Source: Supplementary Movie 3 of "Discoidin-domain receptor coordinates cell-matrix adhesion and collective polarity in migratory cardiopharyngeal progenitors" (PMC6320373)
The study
The authors work on embryos of the tunicate Ciona robusta. Pairs of cardiopharyngeal progenitors, the trunk ventral cells (TVCs), are known to migrate as a leader and a trailer between the ventral epidermis and the trunk endoderm. The authors interfere with cell-surface receptors in these cells and track them in live embryos.

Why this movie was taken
It is one of a set comparing control embryos with embryos expressing different truncated receptors. Here the TVCs express a dominant negative Vegf receptor lacking its cytoplasmic kinase domain, driven by a Foxf enhancer. Red: epidermal membranes (EfnB>hCD4::mCherry). Green: B7.5-lineage nuclei (Mesp>H2B::GFP), that is TVCs and related ATM cells. Green spheres are tracking spots added by software; track lines are coloured by time, blue early to red late. Single view, confocal. The stated step is 3.4 min per frame; the printed clock advances one second per frame, so it appears to count frames, not real time. Scale bar 20 µm.

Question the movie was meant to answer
How do the two tracked cells behave over time, in path and relative position, when this receptor is perturbed?

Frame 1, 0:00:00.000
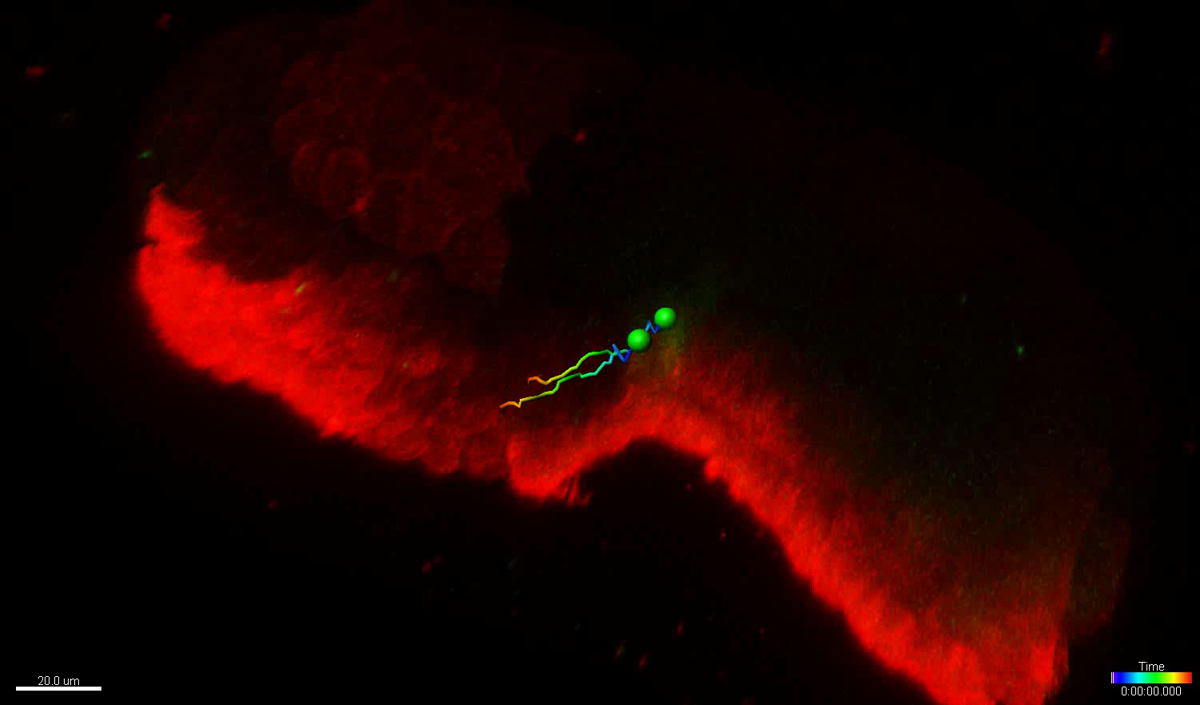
The two tracked trunk ventral cells (TVCs) sit close together at the trunk-tail junction, near the start of migration. Normally, TVCs are born from B7.5 founder cells beside their anterior tail muscle (ATM) sisters, and FGF signalling switches on Foxf in them. They then move forward as a polarized pair between the ventral epidermis and the trunk endoderm, with the leader more protrusive and the trailer following.

The truncated Vegf receptor can probably still bind ligand and pair with intact receptors, but without a kinase domain it cannot pass the signal on. Because a Foxf enhancer drives it, the block should build up mainly in the TVCs themselves, testing whether they need this input to keep direction and order.

The two nuclei lie about 8 µm apart in projection, one closer to the head. The H2B::GFP signal is only a faint haze here, so their positions rest on the tracking spots. hCD4::mCherry marks a strong epidermal band along the ventral trunk and tail. The tracks already show the whole recording: both cells will head toward the anterior trunk, after early zigzags with little net progress. Whether they keep leader-trailer order cannot be judged yet.

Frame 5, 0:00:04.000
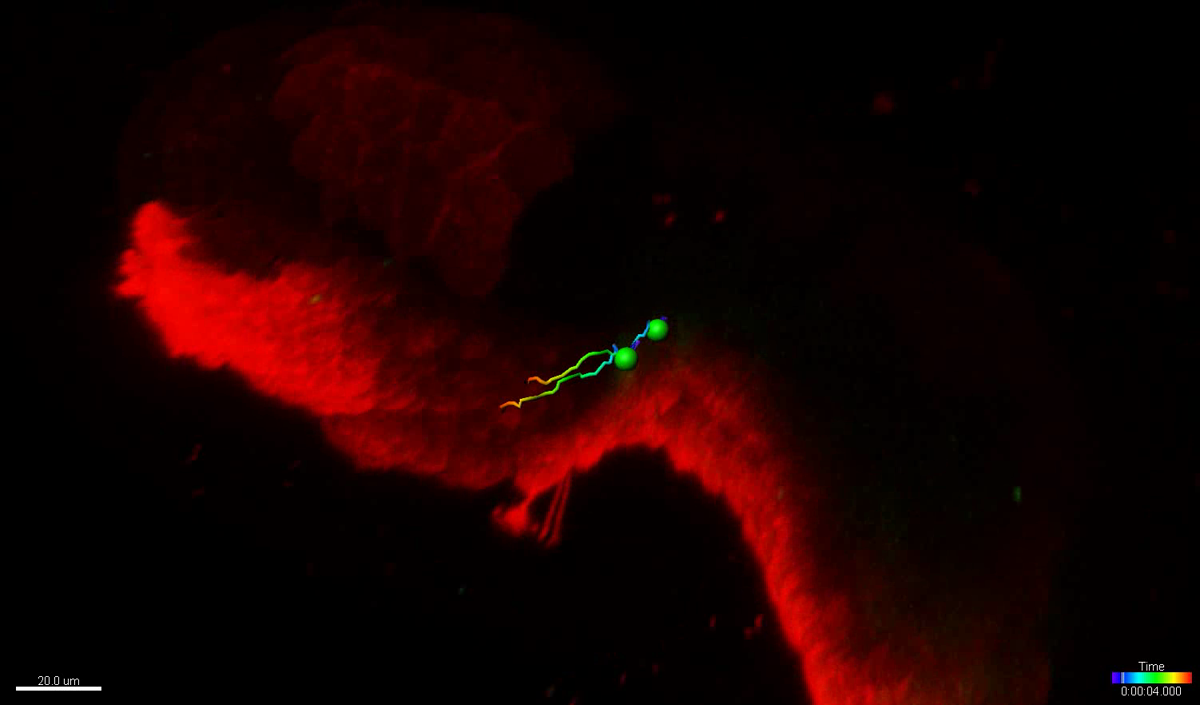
The TVC pair has barely started to migrate, and part of its displacement is probably carriage by the changing embryo. Over four steps (about 14 min at the stated rate), the front cell moves about 5 µm toward the ventral anterior side and the rear cell about 3 µm, widening their projected spacing from 8 to 10 µm while keeping their order. Both advance, slip back together at the third time point, then advance again.

Meanwhile the tail flexes ventrally, sharpening the trunk-tail bend, and the epidermis at that bend shifts several micrometres. The shared back-step therefore probably reflects embryo movement or drift, so the early zigzags I noted need not mean the cells lost direction. The extra spacing is less easily explained by a common shift, though local bending could contribute.

So far, the block has not reversed the pair's order, but the truncated receptor may still be accumulating. Tracked nuclei cannot show whether the front cell is the more protrusive one.

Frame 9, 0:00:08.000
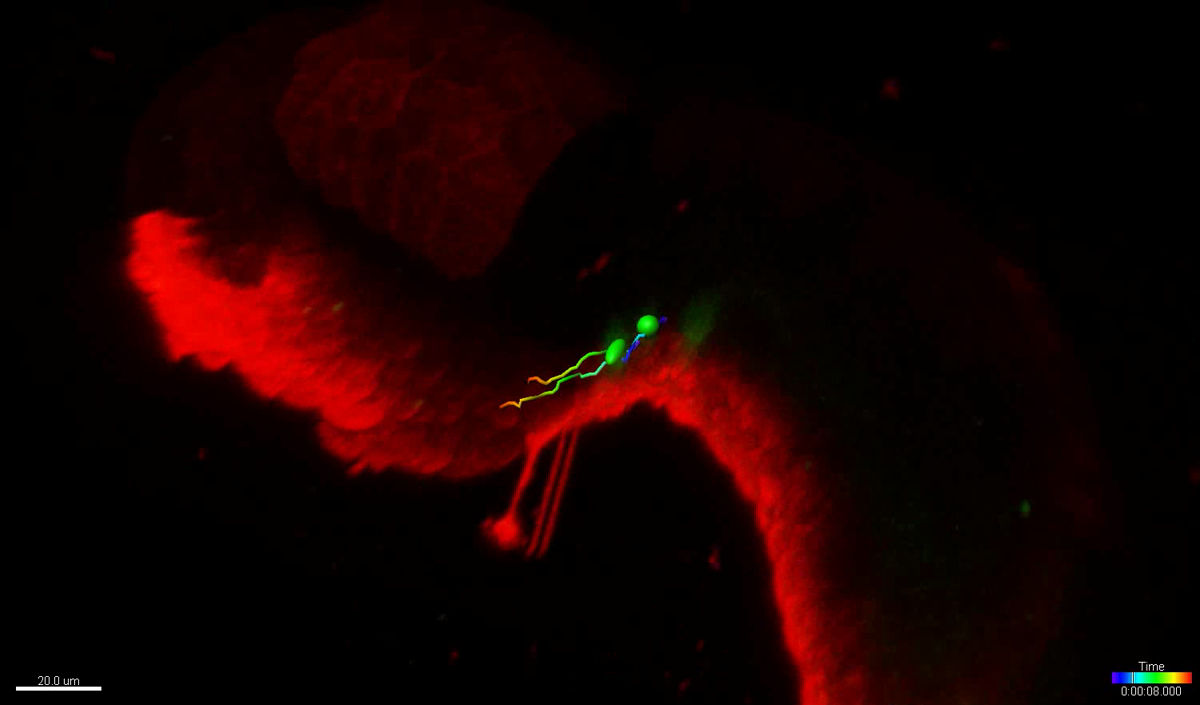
The TVC pair is still moving as a unit, and most of this interval's displacement is probably imposed by the deforming embryo. Both nuclei shift about 2.5 µm anteriorly and slightly dorsally, keeping their order and roughly 10 µm spacing, so the earlier widening has not continued.

They barely move for two steps, jump together, then slip partly back. Meanwhile the epidermis at the trunk-tail bend rises about 10 µm toward them, with a marked step during their shared jump, as morphogenesis deepens the flexure. Because that shift exceeds the cells' own, the tracks cannot yet measure migration over the epidermis.

Mesp>H2B::GFP haze strengthens beside the front cell and in an untracked patch just behind the rear one. The patch probably marks ATM sisters remaining at the tail base; the brightening fits reporter build-up, though a focus change could contribute. The receptor block has not visibly split or reversed the pair, but little independent migration has yet tested it.

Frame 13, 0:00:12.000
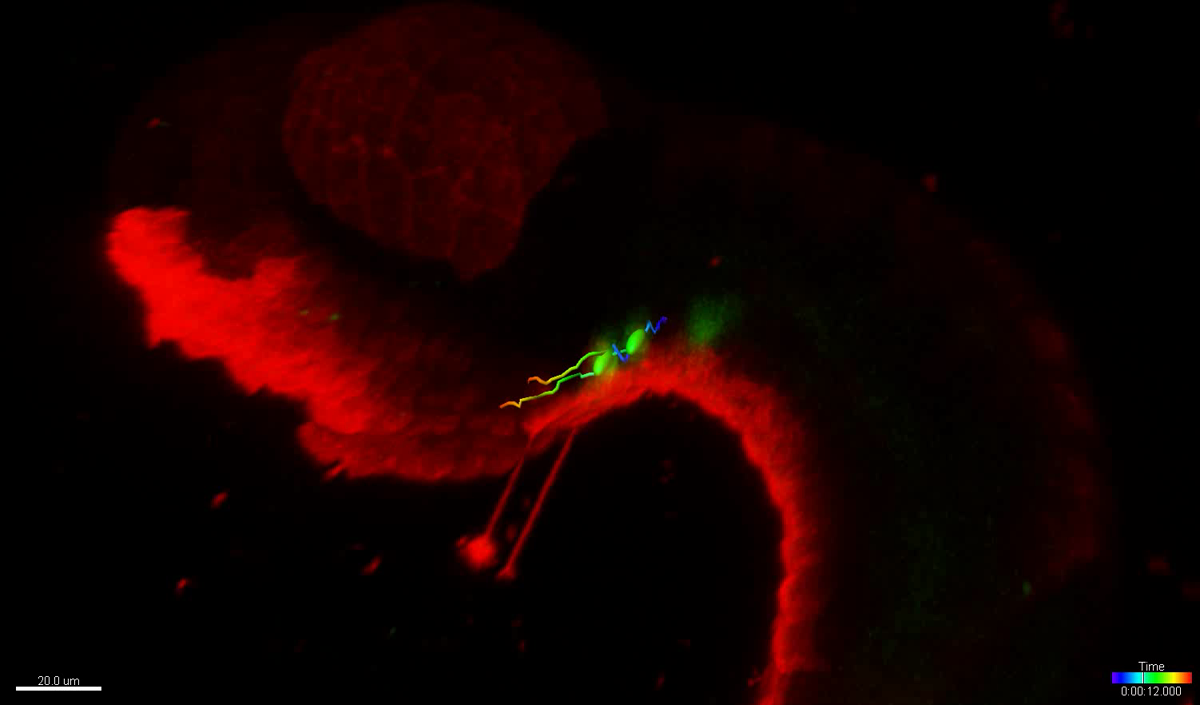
The TVCs now show their first convincing migration away from their presumed ATM sisters, still as an ordered pair. Both nuclei move about 4-5 µm toward the ventral anterior side, while the Mesp>H2B::GFP patch at the tail base shifts slightly backward, so the gap from the rear TVC to the centre of that patch grows from about 12 to 17 µm. The epidermal edge at the bend rises only about 2 µm, so passive carriage explains less than before. Part of the separation may still come from stretching, as the trunk tip moves forward about 5 µm and the tail curls further ventrally.

The rear cell closes up to about 8 µm in small forward steps, then the front cell edges ahead while the rear slips back slightly, restoring roughly 9 µm. This brief accordion-like change suggests contact is kept, although it lasts one time point and tracking jitter or depth could produce it. GFP haze strengthens around both TVCs and the ATM patch, consistent with reporter build-up. So far, blocking the Vegf receptor has not prevented forward movement or reversed their order.

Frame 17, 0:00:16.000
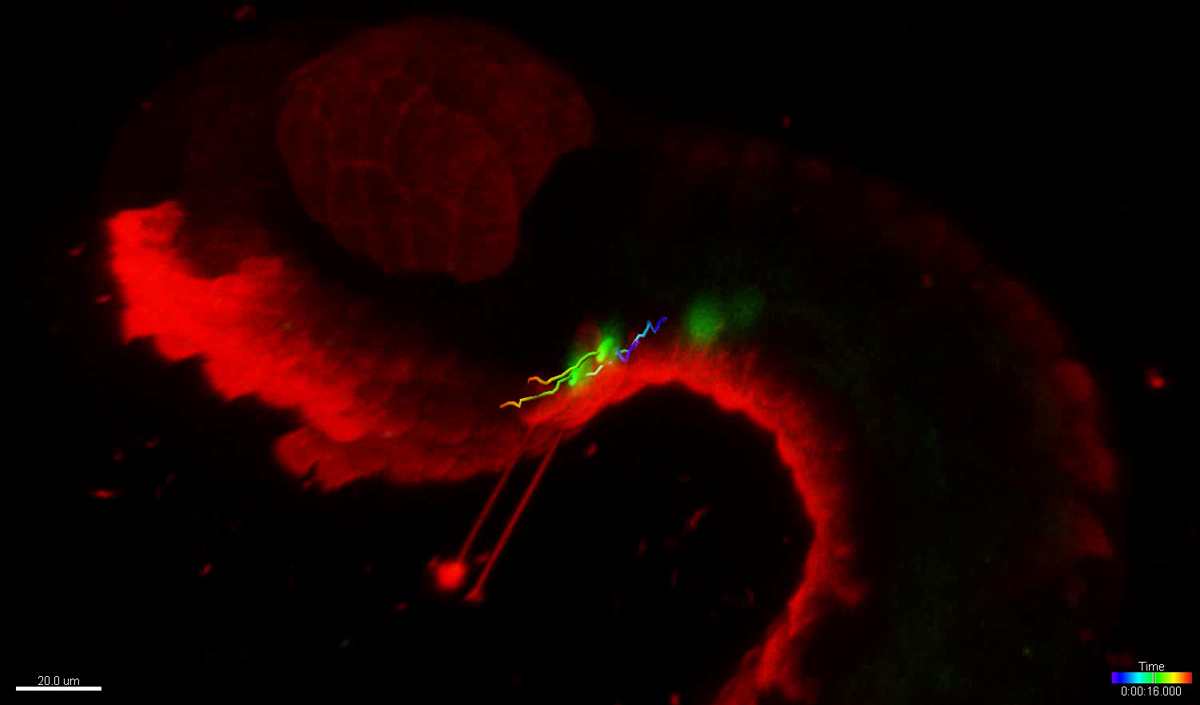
The TVC pair is now in steady forward migration, and the two cells advance almost in lockstep. Both nuclei move about 7 µm toward the ventral anterior side, roughly 0.5 µm/min at the stated rate and faster than before. Most of the gain comes in two shared steps; the front cell then pauses while the rear edges on. Spacing stays near 9 µm and their order holds, so the truncated Vegf receptor has not yet visibly uncoupled them.

The Mesp>H2B::GFP patch at the tail base stays almost in place and now shows two lobes, probably two ATM nuclei, while its gap to the rear TVC widens to about 24 µm. That fixed position makes whole-embryo drift an unlikely cause. The trunk is changing shape, however: its foremost tip ends almost where it began, but the anterior ventral epidermis advances about 4-6 µm. Closer to the TVCs, the root of a lasting hCD4::mCherry-positive strand on the ventral surface shifts forward only about 2-3 µm, so the TVCs probably gain on the epidermis nearest them.

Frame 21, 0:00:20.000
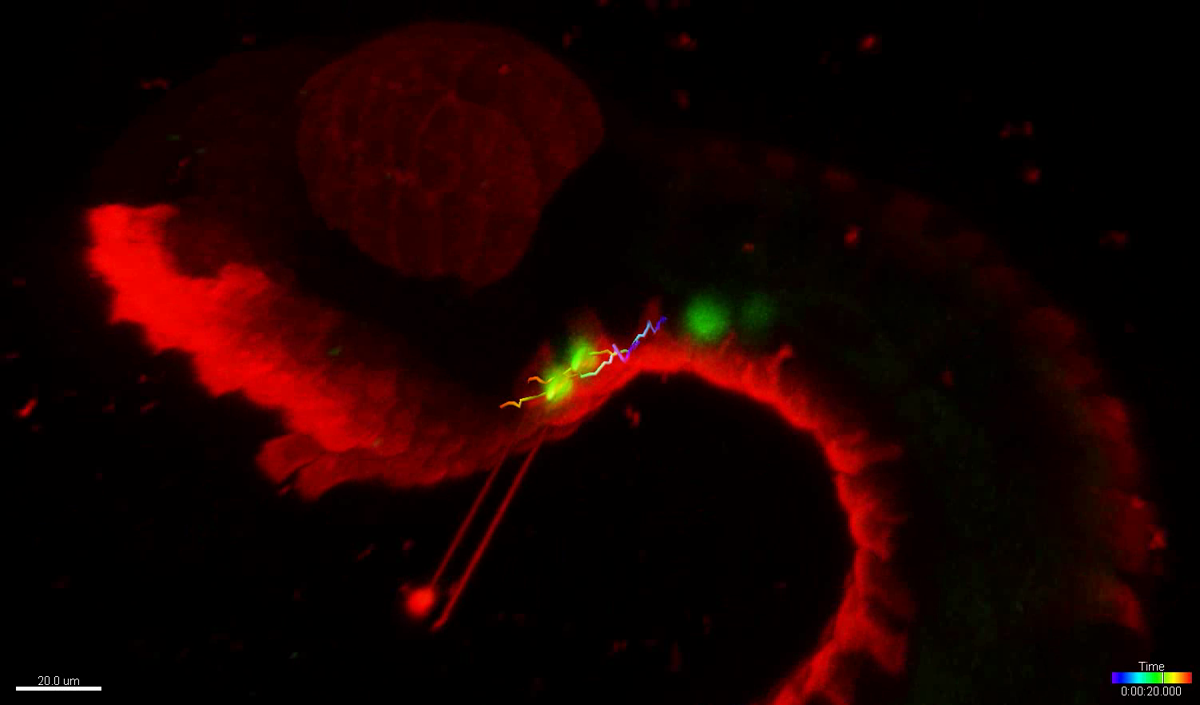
The TVC pair keeps moving forward in order and probably still gains on its substrate, although the trunk is moving too. Both nuclei advance about 6-7 µm toward the ventral anterior side in small, fairly even steps. Much of the ventral trunk epidermis shifts forward about 3-5 µm, and the strand root on the ventral surface nearest the TVCs about 3 µm. The front nucleus began this interval slightly tailward of that root and now lies about level with it, as expected if the cells slide forward over the epidermis; depth is not resolved, so this is a projected comparison.

Spacing stays near 9-10 µm, while the axis between the nuclei tilts so that the front cell sits more ventral. This could be an early loosening of single file or simply a change of viewing angle. The labelled dorsal epidermis slips slightly backward, which fits trunk shape change or embryo rotation. Tail growth or uncurling probably widens the ventral concavity.

The ATM patch stays put and resolves into two rounder nuclei, supporting the earlier reading. The rear TVC is now about 30 µm from the nearer one. Blocking the Vegf receptor has still not split or reversed the pair.

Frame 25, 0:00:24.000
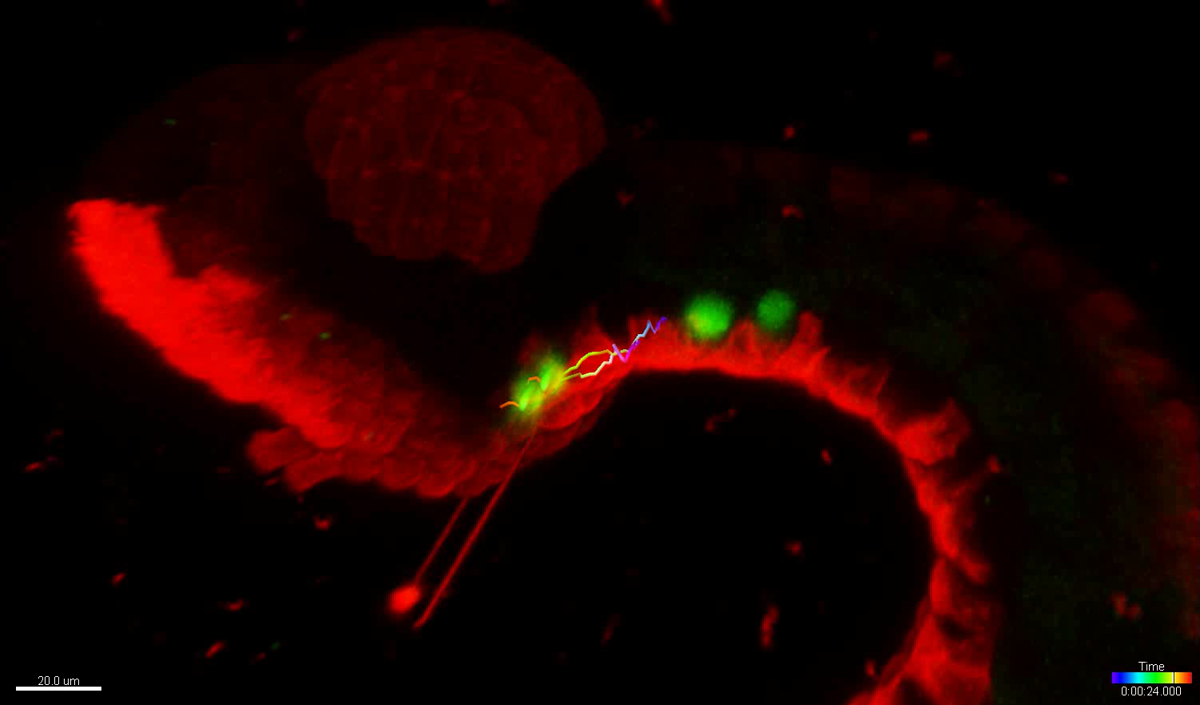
The TVC pair sustains its fastest travel, and the rear cell closes up on the front one. The front nucleus advances about 6-7 µm and the rear about 9 µm toward the ventral anterior side, averaging roughly 0.6 µm/min at the stated rate. Their spacing falls from about 10 to 7 µm, with order unchanged. Such closing up would fit a pair still in contact, although no membrane marker shows the contact itself. The axis between them also swings back toward the path, so the earlier tilt has not progressed into side-by-side movement. Blocking Vegf receptor signalling has therefore not visibly stopped coordinated travel.

Much of this comes while the trunk tip is nearly still; the tip makes most of its 4 µm forward shift only in the last step. The strand root on the nearby ventral epidermis moves about 4-5 µm, less than the cells, so the pair probably gains ground on its substrate, although slip remains approximate in projection.

The tail straightens strongly, its ventral epidermis swinging outward by up to 20 µm. The nearer ATM nucleus stays almost put while the farther one shifts back about 4 µm and brightens, probably through tail extension plus reporter build-up or a change in depth. The gap from rear TVC to nearer ATM nucleus reaches about 40 µm.

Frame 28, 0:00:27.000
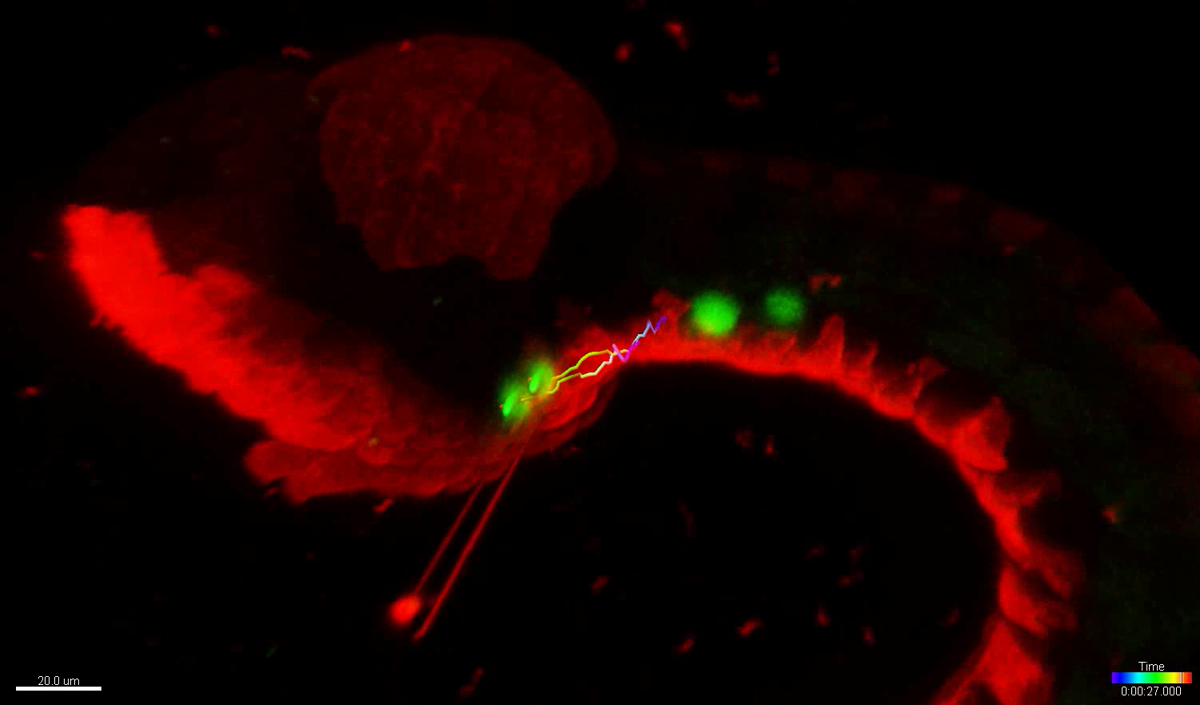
The TVC pair continues forward as a unit but has slowed. The nuclei advance only about 2-4 µm toward the ventral anterior side, roughly 0.3 µm/min at the stated rate, about half their previous pace. The trunk tip also moves forward about 2 µm, and the strand root on the nearby ventral epidermis about 1-2 µm, so the cells' gain over the epidermis is probably small. The pair may be nearing the end of its path or meeting more resistance, but three steps cannot separate these from ordinary pauses.

The front cell advances more than the rear, so spacing recovers from 7 to about 8-9 µm, and the axis remains oblique. The close approach of the last interval was therefore temporary rather than the start of an overtake. Blocking Vegf receptor signalling has still not visibly split or reordered the pair, and little of the recorded track remains ahead.

The tail keeps straightening, its ventral epidermis swinging outward by up to about 18 µm. The nearer ATM nucleus drifts back about 1 µm and the farther one about 3 µm, probably carried by tail extension, so the two ATM nuclei spread apart and the gap from rear TVC to nearer ATM nucleus reaches about 44 µm.

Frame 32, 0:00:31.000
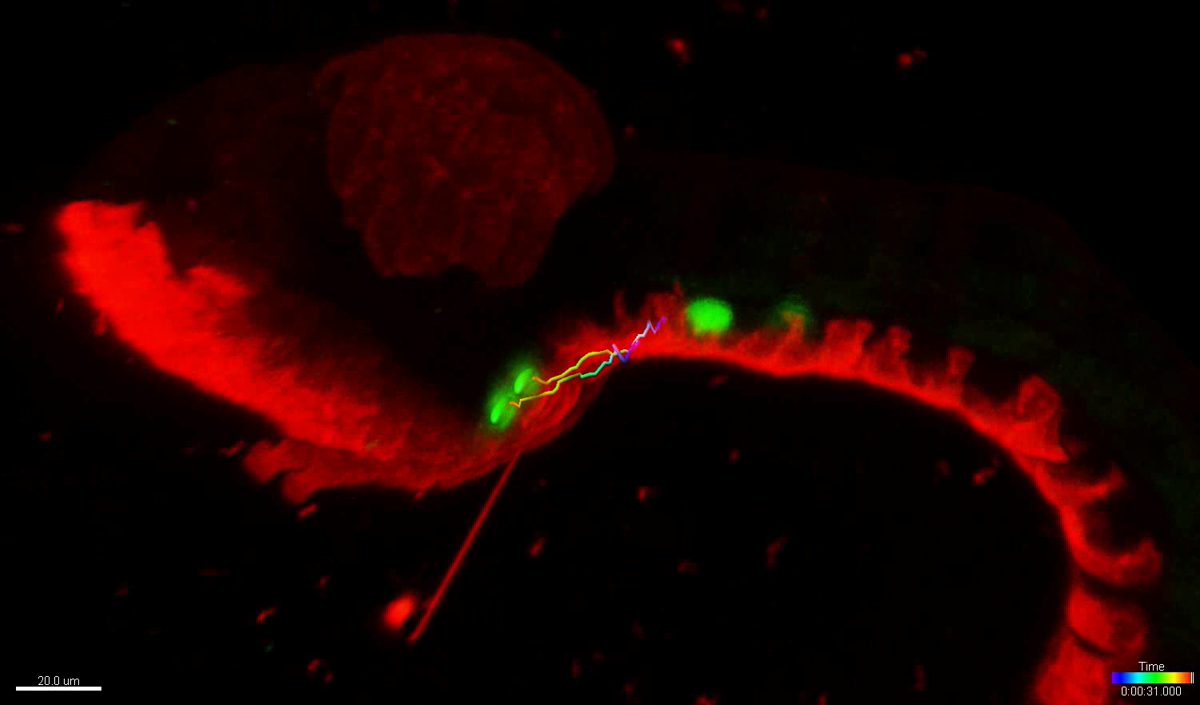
The TVC pair creeps forward and then nearly stalls, still ordered but less clearly in single file. Both nuclei advance only about 3 µm, mostly in the first two steps, for an average near 0.2-0.25 µm/min at the stated rate. The trunk tip moves forward 1-2 µm, while the strand root on the nearby ventral epidermis hardly moves, so what little travel remains is probably over the substrate. The front nucleus now lies about 5 µm headward of that root. Two slow intervals in a row make a real slowdown near the end of the path more likely than an ordinary pause.

Spacing stays near 9 µm, but the axis between the nuclei steepens slightly, with the front cell more ventral. This could be mild loosening of alignment under the Vegf receptor block, or embryo rotation. Rotation is plausible: the tail keeps straightening, its ventral epidermis swinging out by up to 15 µm, while the farther ATM nucleus dims abruptly and overlaps epidermal signal, as the nearer one stays bright. That dimming suggests depth contributed to its earlier brightening.

In this embryo, the block has prevented neither sustained forward travel nor stable leader-trailer order; any subtler defect needs comparison with controls.

